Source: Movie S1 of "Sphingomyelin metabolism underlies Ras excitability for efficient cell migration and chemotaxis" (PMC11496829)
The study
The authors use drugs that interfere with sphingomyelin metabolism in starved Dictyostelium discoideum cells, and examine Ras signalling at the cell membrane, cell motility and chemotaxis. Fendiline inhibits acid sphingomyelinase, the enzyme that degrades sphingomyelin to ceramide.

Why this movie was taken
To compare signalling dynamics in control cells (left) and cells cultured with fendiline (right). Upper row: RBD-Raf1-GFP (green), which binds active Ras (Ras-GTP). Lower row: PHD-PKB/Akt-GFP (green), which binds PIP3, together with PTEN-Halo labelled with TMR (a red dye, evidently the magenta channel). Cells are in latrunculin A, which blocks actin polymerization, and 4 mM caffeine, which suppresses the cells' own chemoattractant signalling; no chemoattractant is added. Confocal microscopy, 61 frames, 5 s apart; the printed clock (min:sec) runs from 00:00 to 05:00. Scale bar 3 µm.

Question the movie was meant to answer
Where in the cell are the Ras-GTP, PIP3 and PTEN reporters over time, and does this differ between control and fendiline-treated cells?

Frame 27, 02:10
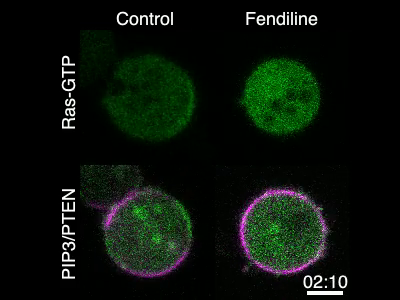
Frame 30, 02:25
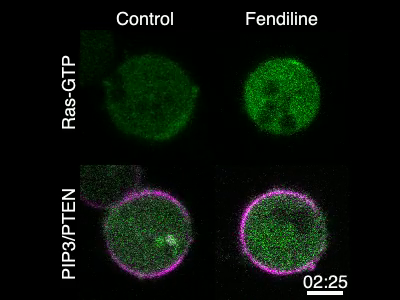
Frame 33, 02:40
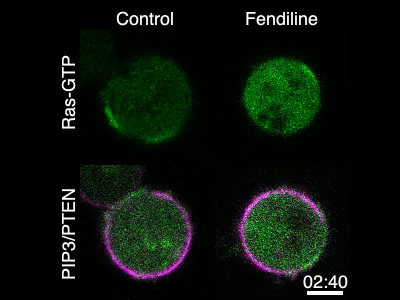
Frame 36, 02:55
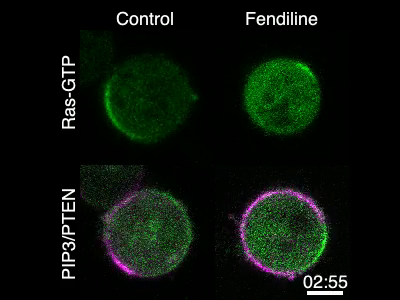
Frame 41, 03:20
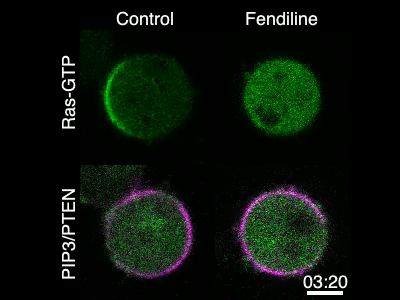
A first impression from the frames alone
Fendiline fronts amplify well while their borders stay almost pinned. Seen: PHD at 02:55-03:10 becomes at least as conspicuous as many control fronts, but the PTEN borders hardly move. The second RBD-Raf1 arc (03:40-03:55) likewise brightens without widening. Inference: local positive feedback works but the activator fails to ignite neighbouring membrane. This suggests lower activator mobility, a raised threshold outside the domain, or a fixed membrane heterogeneity. In reaction-diffusion theory, a standing domain and a travelling wave are different regimes of one network, so the drug may shift the regime.

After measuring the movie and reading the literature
Short-lived Ras fronts fail to spread under fendiline
In the fendiline-treated amoebae shown, patches of front signalling brighten and then die within about a minute instead of circling the cell; this is the paper's own result, and in the one cell where the patch edge could be followed it stood still for about 25 seconds but was not fixed throughout.

What cannot be tested comes first: the reader's mechanisms (lower mobility, a higher local threshold, fixed heterogeneity) need measurements these movies do not contain, and PTEN is shown in one fendiline cell only.

Control cells here carry a front that circles the membrane: active Ras and PIP3 arcs sweep round, with PTEN filling in behind. The fendiline cells are mostly quiet. One PIP3 patch and two Ras arcs appear, brighten and vanish, three of three.

Part of the observation holds. In the PIP3/PTEN cell, PTEN falls to about a third of its earlier level over some 80 degrees, and from frame 33 to 38 neither border moves measurably. This is unlike control: borders were still in at most 1 of 30-42 control windows, against 6-9 of 20 around this event. The second Ras arc brightens from 1.61 to 2.02 in frames 45-48 at a width of 74-80 degrees.

The rest needs correcting. The gap borders move 6-10 degrees per frame while it opens, and the lower one about 4 while it closes. Inside the gap the PIP3 centre travels about 35 degrees in frames 34-39, within the control range. The Ras arc first widens, then holds, shifts about 30 degrees and dies. Its enrichment is weaker than control, although this one PIP3 event is strong. Some opening motion may be membrane sliding, since a bleb moved with the lower border. I infer aborted excitable pulses rather than standing domains. A still gap with PIP3 moving inside would fit a brief Ras pulse driving a bistable PIP3/PTEN switch, a mechanism already proposed.

Other movies broadly agree. Fendiline panels (11 cells, 73 events) show mostly short-lived domains; waves return after sphingomyelinase or washing and in some cells with phosphatidylserine. Brighter domains are wider (rho 0.67) and move further (0.38), so intensity and spread are not uncoupled. Against a clean picture, some fendiline domains travel far, and median drift does not separate every panel.

The source paper already contains the finding. It shows transient, narrow domains, writes that extra Ras was not sufficient for spatially spreading the excited state, measures a raised threshold, and proposes reduced lateral diffusion of Ras-GTP and lipid heterogeneity. The residue is PIP3 moving within a still PTEN hole: one event, one plane, possibly spreading out of view. It needs three-dimensional Ras, PIP3 and PTEN imaging of many events.

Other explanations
1. Reduced lateral diffusion of Ras-GTP. For: RasG overexpression makes more domains that do not spread; the authors propose it. Against: no mobility measurement, and some fendiline domains travel. About 35% as a contributor.
2. Standing-domain regime. For: still borders in 1 event. Against: it opens and closes; 3 of 3 events here vanish; paper lifetime 62.5±46.9 s. About 5%.
3. Fixed membrane heterogeneity at the border. For: a bleb stayed within about 10-14 deg of the lower border in frames 30-34 while both moved about 30 deg. Against: 1 event; while closing the border left the bleb region. About 10%.
4. Optical section: the patch may spread above or below the plane. Not excluded. About 20% as a contributor.
5. Display or duplicate-frame artefact. No near-duplicate frames; signal far above noise. About 3%.

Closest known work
Nearest: PMC11496829 (source, opened): same cells and movie, same conclusion (local amplification without propagation) and same proposed mechanisms. Left over: border velocities, and PIP3 moving inside a still PTEN gap, in one event.
PMC6203803 (opened, passages): PIP3/PTEN mutual inhibition, sharp borders, and in HsPTEN cells a 'slowly dynamic domain border'; no lipid drug.
PMC6432713 (opened, passages): excitable Ras coupled to bistable PIP3/PTEN explains travelling and stationary domains, and PTEN returns with a delay; no fendiline.
PMC8479871 (opened, passages): PIP3 waves pinned at the curved contact perimeter; geometry, no drug.
PMC10933043 (opened, passages): review of transient domains and waves; cites the source.
PMC6413885 (not opened; abstract): wave form depends on feedback strength.

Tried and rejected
- 'Borders almost pinned throughout': rejected; 4-10 deg/frame during opening and closing. Stillness in mid-event kept: control comparison in a check.
- 'Amplify well' in general: rejected for Ras (1.80 against 2.29; Fig. 2C); accepted for the single PHD event.
- Spread uncoupled from intensity: not supported; positive correlations across 73 fendiline events.
- Standing-domain regime: rejected as main explanation.
- PTEN texture as rotation reference: mostly 0.2-0.5 correlation after frame 27, too weak; bleb used instead.
- Drift medians fail to separate S4A from S4B, and S3D and S2 do not fit a clean order.
- Fixed threshold merged a static bright rim with the PHD event (frames 1-49); a check used baseline subtraction.

